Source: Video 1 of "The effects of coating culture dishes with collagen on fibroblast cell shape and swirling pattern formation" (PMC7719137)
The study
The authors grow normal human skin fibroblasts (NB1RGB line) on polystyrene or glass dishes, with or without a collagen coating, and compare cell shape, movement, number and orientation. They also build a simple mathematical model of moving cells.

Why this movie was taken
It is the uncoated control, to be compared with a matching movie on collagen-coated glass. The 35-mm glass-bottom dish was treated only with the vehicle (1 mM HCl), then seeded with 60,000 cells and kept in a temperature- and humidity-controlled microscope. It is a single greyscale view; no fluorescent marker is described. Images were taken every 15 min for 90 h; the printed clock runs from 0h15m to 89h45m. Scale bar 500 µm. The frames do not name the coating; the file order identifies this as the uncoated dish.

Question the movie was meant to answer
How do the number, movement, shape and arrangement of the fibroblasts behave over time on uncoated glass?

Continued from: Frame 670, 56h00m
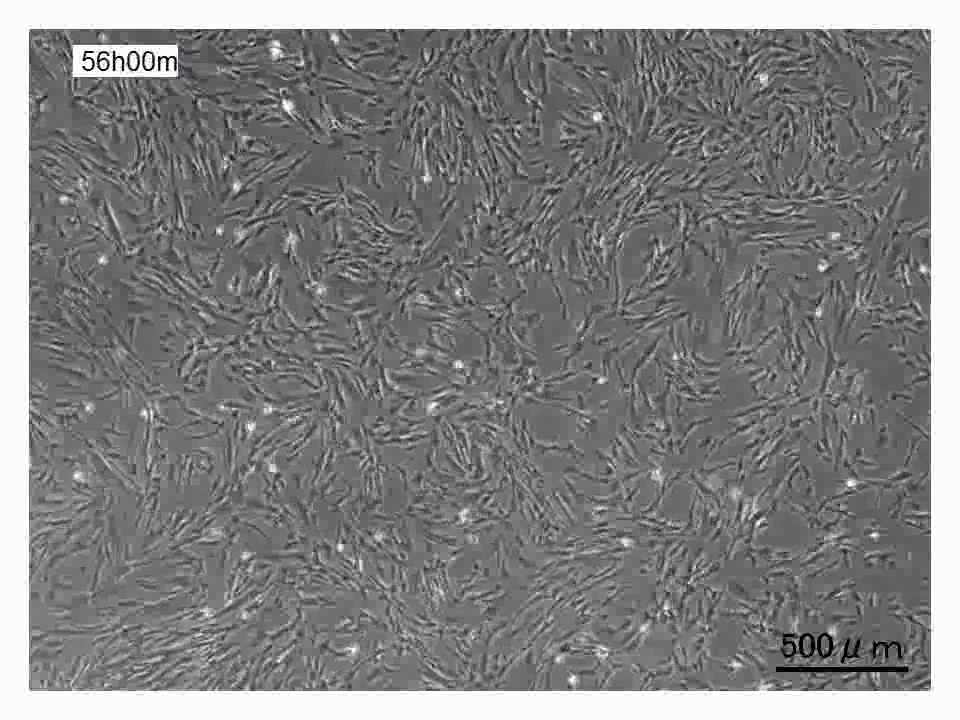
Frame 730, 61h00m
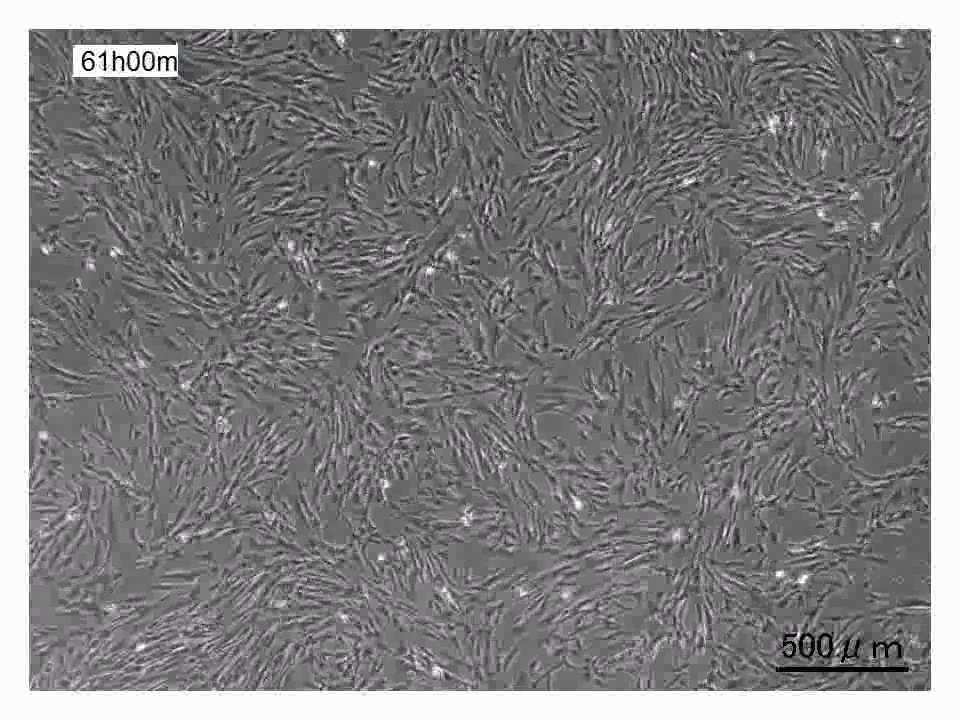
The fibroblasts are closing gaps and consolidating larger parallel patches, probably because continued division leaves fewer directions in which a cell can crawl without meeting a neighbour. Rounded cells thin from about three dozen per view at 57h00m to under two dozen around 60h15m, then partly recover by 61h00m, so this is a lull rather than clear contact inhibition. Spread cells look moderately denser.

Left of centre, a lobed bright mass at 57h30m becomes a stretched streak beside a bare gap by 58h30m. By 59h15m it has largely dispersed and spindles occupy the gap. Cells respreading fits this, though detachment of a dying cell does too.

The arching band nearby holds until about 58h30m, then merges with broader groups. The lower-left oblique patch expands into a wide stream, and cells splay into a fan at lower right. Mismatched directions still meet at these borders, so alignment has lengthened in range but remains regional. The low-central bright clump persists.

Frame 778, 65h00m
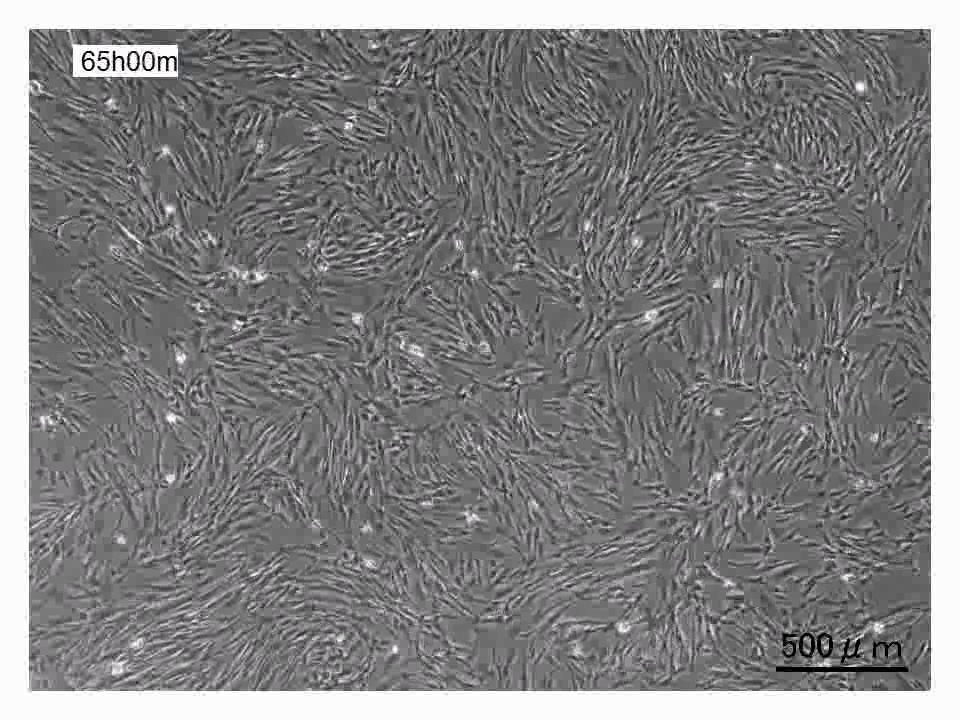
The fibroblasts are linking their parallel patches into curved streams, probably because crowded cells can follow a neighbour's flank more easily than turn across it. The lower-left stream bends into an arch, and by about 62h00m to 63h00m cells curl around a small whorl at its inner edge, which is still there at 65h00m. Such a whorl can form where neighbouring directions do not match and the cells bend around the misfit. Another curved group persists at upper right, and the upright patch right of centre becomes denser and more uniform. The lower-right fan, in contrast, loosens by 65h00m, so even crowded patterns still remodel.

Division continues: rounded cells number roughly two to three dozen and rise modestly toward the end, including a short row left of centre at 65h00m that was absent at 64h15m. This supports the earlier view that 60h15m was only a lull. Gaps shrink slightly, and the low-central clump remains. Order is still regional, with sharp changes of direction between streams.

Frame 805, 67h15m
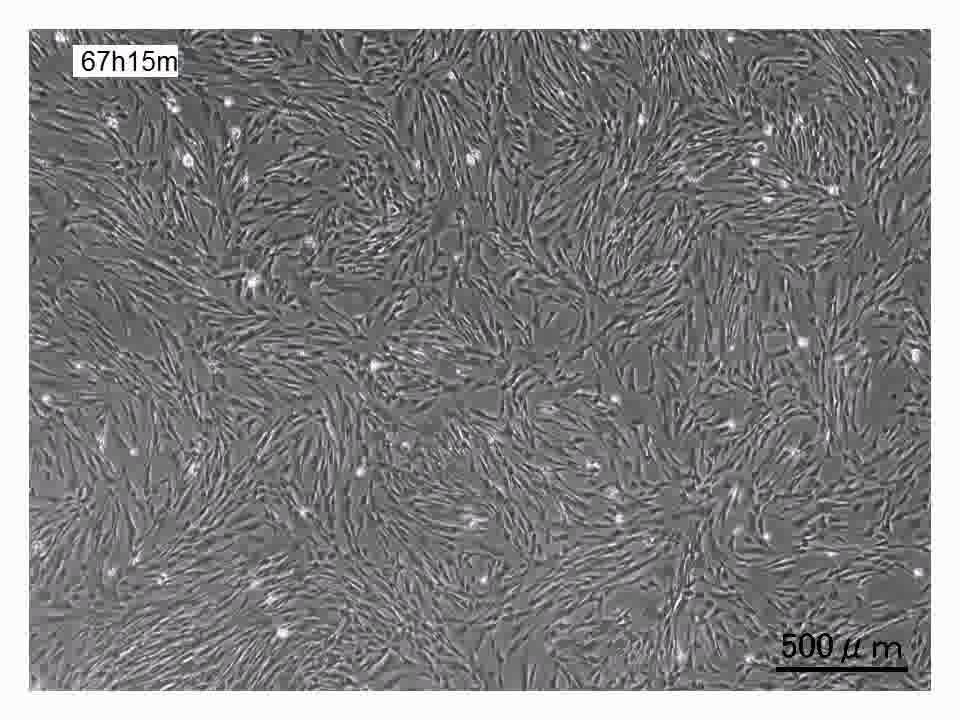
The fibroblasts keep dividing while their curved streams stay fluid, so crowding has channelled crawling without freezing it. The row of rounded cells left of centre has largely dispersed by 65h30m and spindles lie there soon after, as expected if they were mitotic cells or daughters regripping the glass. Rounded cells dip to roughly two dozen around 66h00m, then recover to about three to four dozen by 67h15m, including a new loose group at upper right. Crowding has therefore not stopped division, although a similar number of rounded cells among many more spread ones means that a smaller share is dividing than a day earlier.

In the upper left, an arch of cells bends round to meet the compact group below it, forming a more complete swirl by 66h30m to 67h15m, probably as cells follow one another's flanks around mismatched patches. Meanwhile the small lower-left whorl is no longer distinct, and oblique cells run through its place, so small mismatches can still be smoothed away. The upright patch right of centre and the low-central clump persist. Order remains regional.

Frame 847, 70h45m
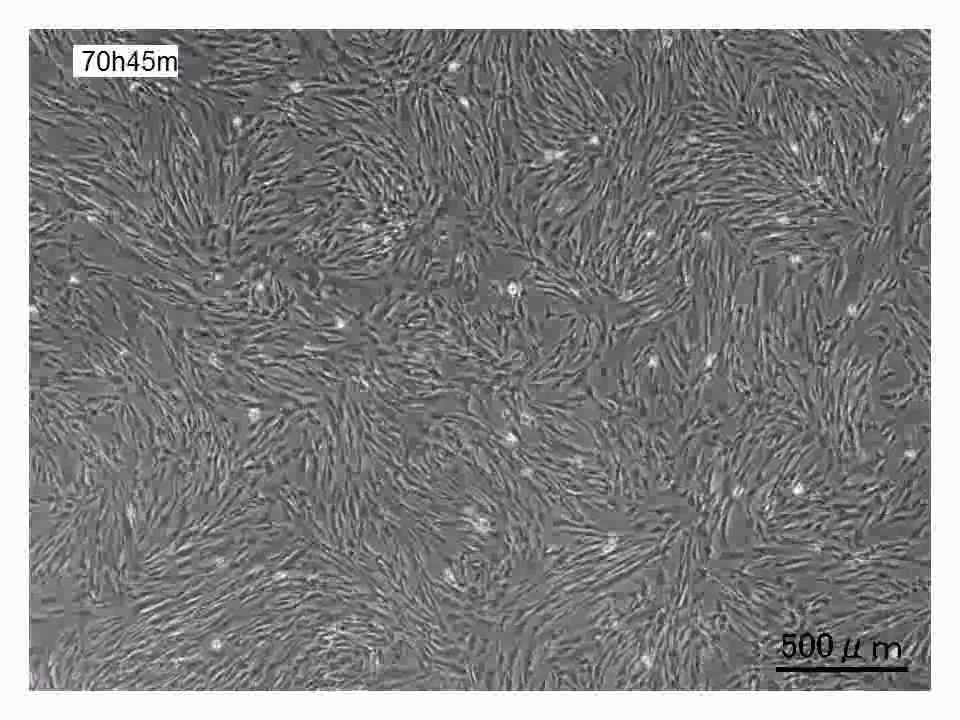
The fibroblasts are now so closely packed that their main streams hold their course while single cells round up and rejoin them. Left of the lower-right border, where several streams converge, a loose group of rounded cells gathers from about 68h30m, is clearest at 69h30m and has mostly dispersed by 70h15m. That timing fits neighbouring mitoses and respreading daughters, though some cells may have detached. One blurred bright body in the midst of this group was already there at 67h15m and remains at 70h45m, so it is probably dead material above the layer and not a dividing cell. Elsewhere rounded cells still change place; they ease to roughly two to three dozen by the end, too small a fall to show contact inhibition.

In the upper right, a curved stream meets the upright patch at a sharp angle, and this border stays in nearly the same place throughout. Cells on each side probably align with their own flank neighbours, so neither direction overruns the other. The upper-left swirl also survives, and remaining gaps narrow slightly. Crowding therefore seems to stabilise regional order along with its mismatched borders, without bringing the whole field into one direction. The low-central clump persists.

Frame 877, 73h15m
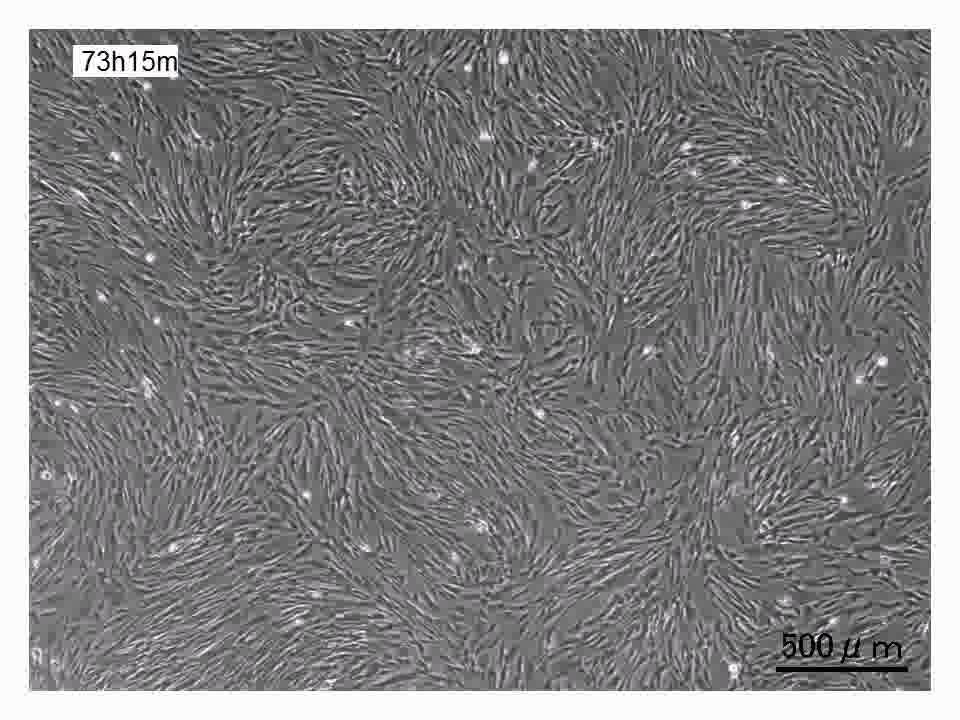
The fibroblasts are smoothing the inside of their streams while keeping the larger pattern, probably because each cell can still slide along its neighbours but has little room to turn across them. In the upper-left swirl, cells curve into the gap along its lower edge, and by 73h15m they form a more continuous oval. A small compact nest just below stays recognisable throughout, with transverse cells crowding round it. The sharp upper-right border and the upright patch also hold, so the gap inside the swirl fills faster than these mismatched directions resolve.

Division continues, with roughly two to three dozen rounded cells per view, mostly at new places. A short group right of centre at 71h30m to 72h00m has dispersed by 72h30m, and a lobed bright group at the swirl's right end, clearest at 72h30m, has mostly flattened or dispersed by 73h15m. Both fit mitosis and respreading, though some detachment is possible. Cells look only slightly denser, and the low-central clump persists.

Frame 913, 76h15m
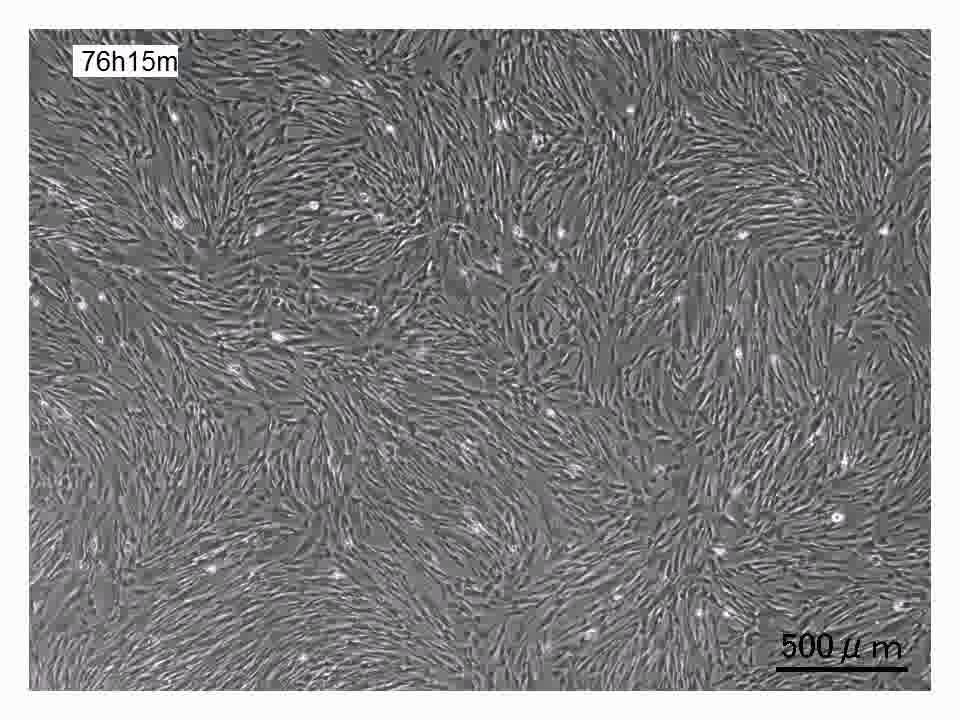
The fibroblasts are dividing within streams that hold their direction, probably because packed neighbours guide the daughters back into line as they respread. A loose row of rounded cells forms along the oblique stream at far left at 73h45m to 74h15m and has mostly gone by 74h45m, leaving spindles with the same orientation. Below it, a bright body at 73h45m becomes double at 74h00m and a pair stretched along the transverse stream at 74h15m, then fades into the spread cells within half an hour. Sisters separating along their neighbours' axis would explain this, though detachment cannot be excluded. Rounded cells fluctuate around three dozen without a clear trend, so there is no sign yet of a fall in division over these hours.

The compact nest below the upper-left swirl stays recognisable until about 75h45m; by 76h15m transverse cells cross more of it. The converging upright fan beside it, the upper-right border and the low-central clump persist. Density gains are too slight to judge, and order remains regional.

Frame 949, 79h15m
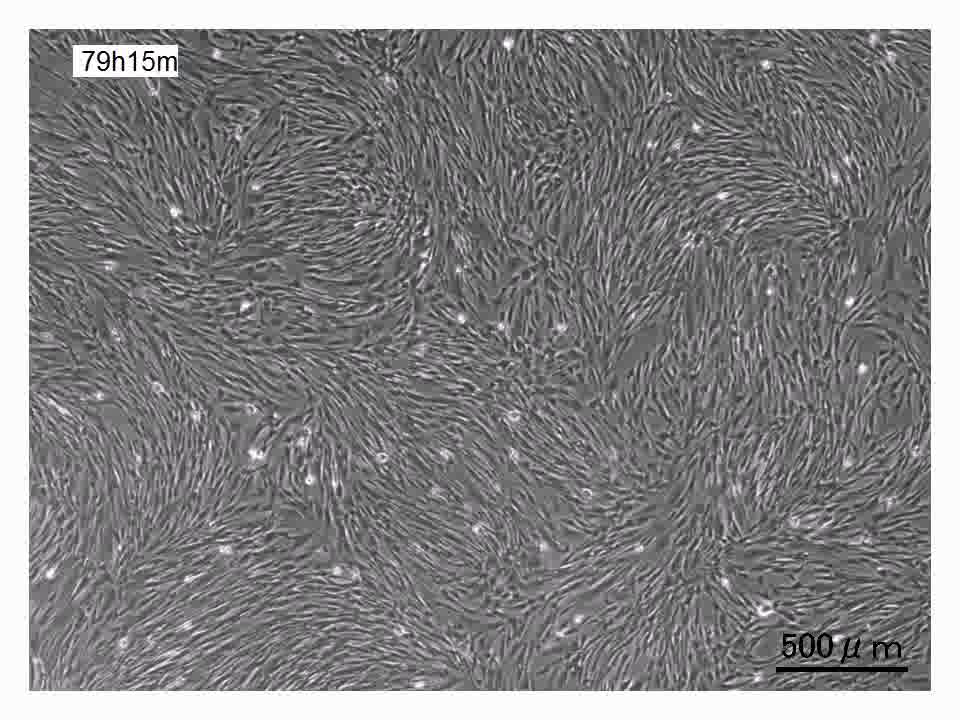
The fibroblasts are still dividing despite near-confluence, though probably as a smaller share of a much larger population. Rounded cells fall to about two dozen by 77h15m to 77h45m, then rise to roughly four dozen or more at 79h15m, comparable with the highest counts since the cells settled. The dish held about half as many spread cells in the burst at 37 h, so a similar count now means a lower mitotic fraction. Contact inhibition may therefore be acting on part of the population without stopping division. Several rounded cells in the upper-left swirl at 76h45m are gone by 77h45m, and a lobed group at its right end at 78h45m has largely flattened or dispersed half an hour later. Both fit mitosis and respreading. A new loose group has just gathered beside the converging upright fan left of centre, so its fate is still open.

The swirl closes further: cells bend around its right end and along its lower edge into nested arcs, and the compact nest below is no longer distinct. Cells are probably sliding into line with curved neighbours, absorbing a small mismatch. The upper-right border and low-central clump persist, so order stays regional.

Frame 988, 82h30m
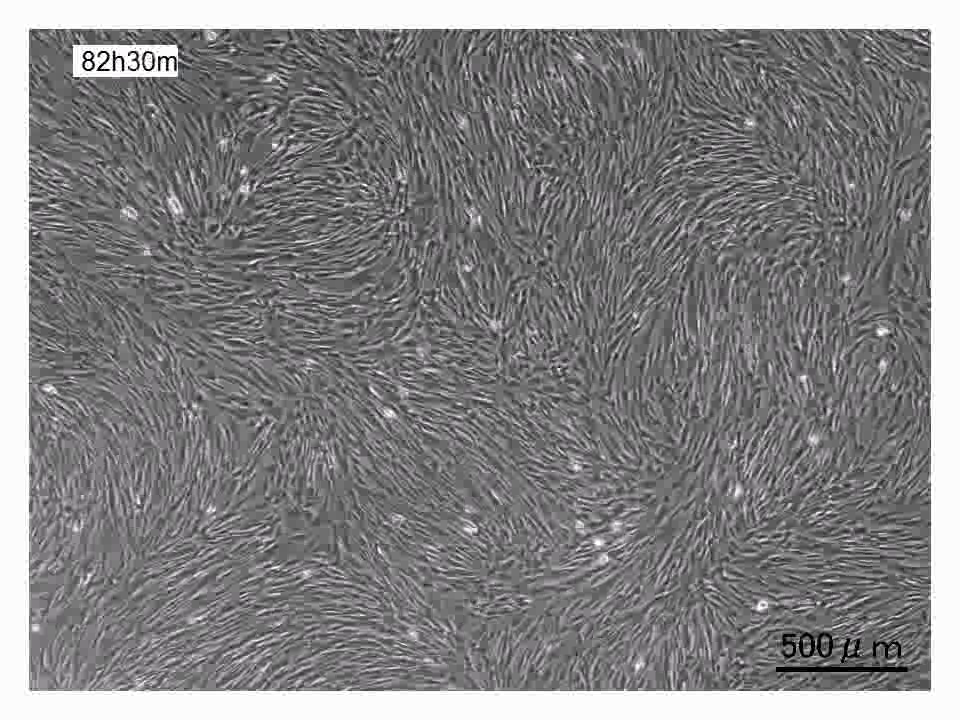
The fibroblasts are still dividing inside a pattern that has become largely stable, probably because packed neighbours supply the direction for each respreading cell. The group beside the converging upright fan has mostly dispersed by 79h45m. Within the fan, one bright body stays round through 80h00m and enlarges at 80h15m. By 80h45m two bright bodies are stacked along the fan's axis, and by 81h30m only upright spindles lie there. Daughters rejoining the fan's direction would explain this, but the two bodies are about 110 µm apart when first seen, wide for sisters, so a second cell rounding nearby is also possible.

The high count at 79h15m was brief: rounded cells fall to roughly two to three dozen within half an hour and stay near that level, so it did not mark sustained faster division. A new loose group left of the lower-right border at 82h30m has an open fate. Bodies low in the centre and above the scale bar hold their places throughout and are probably dead or poorly attached.

The upper-left swirl and upper-right border persist while small gaps narrow, so order remains regional.

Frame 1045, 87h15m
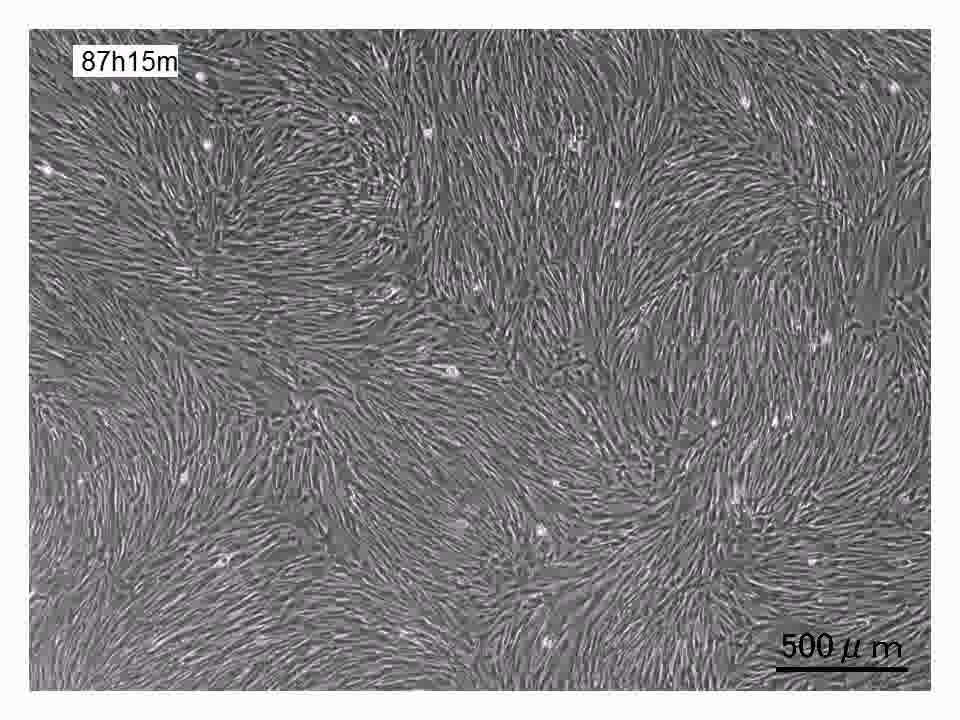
The fibroblasts now form a near-confluent sheet of curved streams in which division and crawling are both slowing. Rounded cells fall from about three dozen per view to under two dozen around 84h00m, reach their lowest level near 85h45m to 86h30m, and recover only to about two dozen by 87h15m. Such low counts have not been seen since about 27 h, when there were far fewer cells, so the share of cells rounding up has clearly dropped. Early contact inhibition could explain this, although nutrient loss could too. Cell bodies also shift roughly half as far in each half hour as on the second day.

The group left of the lower-right border has mostly dispersed by 83h15m, and aligned spindles fill its place by 84h00m. Another group along the top of the upper-left swirl at 85h30m has thinned an hour later. Both fit mitosis and respreading, though detachment is possible. The body above the scale bar lasts to 84h30m, looks double and stretched along its neighbours at 85h00m and is gone by 85h30m. My "dead or poorly attached" reading is therefore less secure; a delayed division is possible. The low-central clump persists, only faintly by the end.

The swirl and converging fan hold, and the upper-right border keeps its place while its angle begins to soften, so flank contacts probably preserve regional order without one shared direction.

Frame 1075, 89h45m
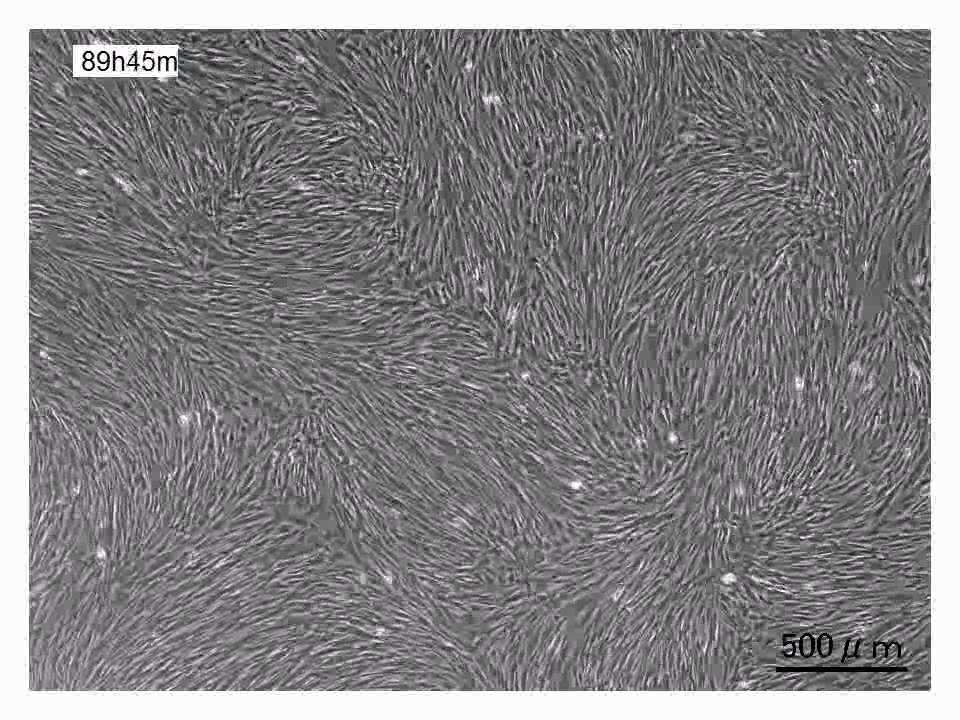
The fibroblasts end the movie as a near-confluent sheet still dividing, but crawling slowly, within mostly stable streams. Rounded cells stay near one and a half to two and a half dozen per view and keep changing place, so the recent thinning has neither deepened nor clearly reversed. Contact inhibition remains possible but unproven. One rounded cell in the central upright stream, clear at 89h00m, is replaced by aligned spindles by 89h15m, consistent with mitosis and respreading.

The swirl, converging fan and border between transverse and upright streams hold. Cell bodies now shift only about half as far per half hour as on the second day, yet neighbours are still becoming slightly more parallel, so small adjustments along the streams continue. A bright, irregular cell or small group sits at that border from about 88h30m to the end, perhaps squeezed upward where directions clash. The upper-right border looks softer toward its inner end, so large mismatches may still relax slowly. The low-central clump is barely visible.

Over 90 h, uncoated glass supported crawling, division and slender spindles. Crowding and flank contacts probably built the regional order, since no shared direction emerged across the field.

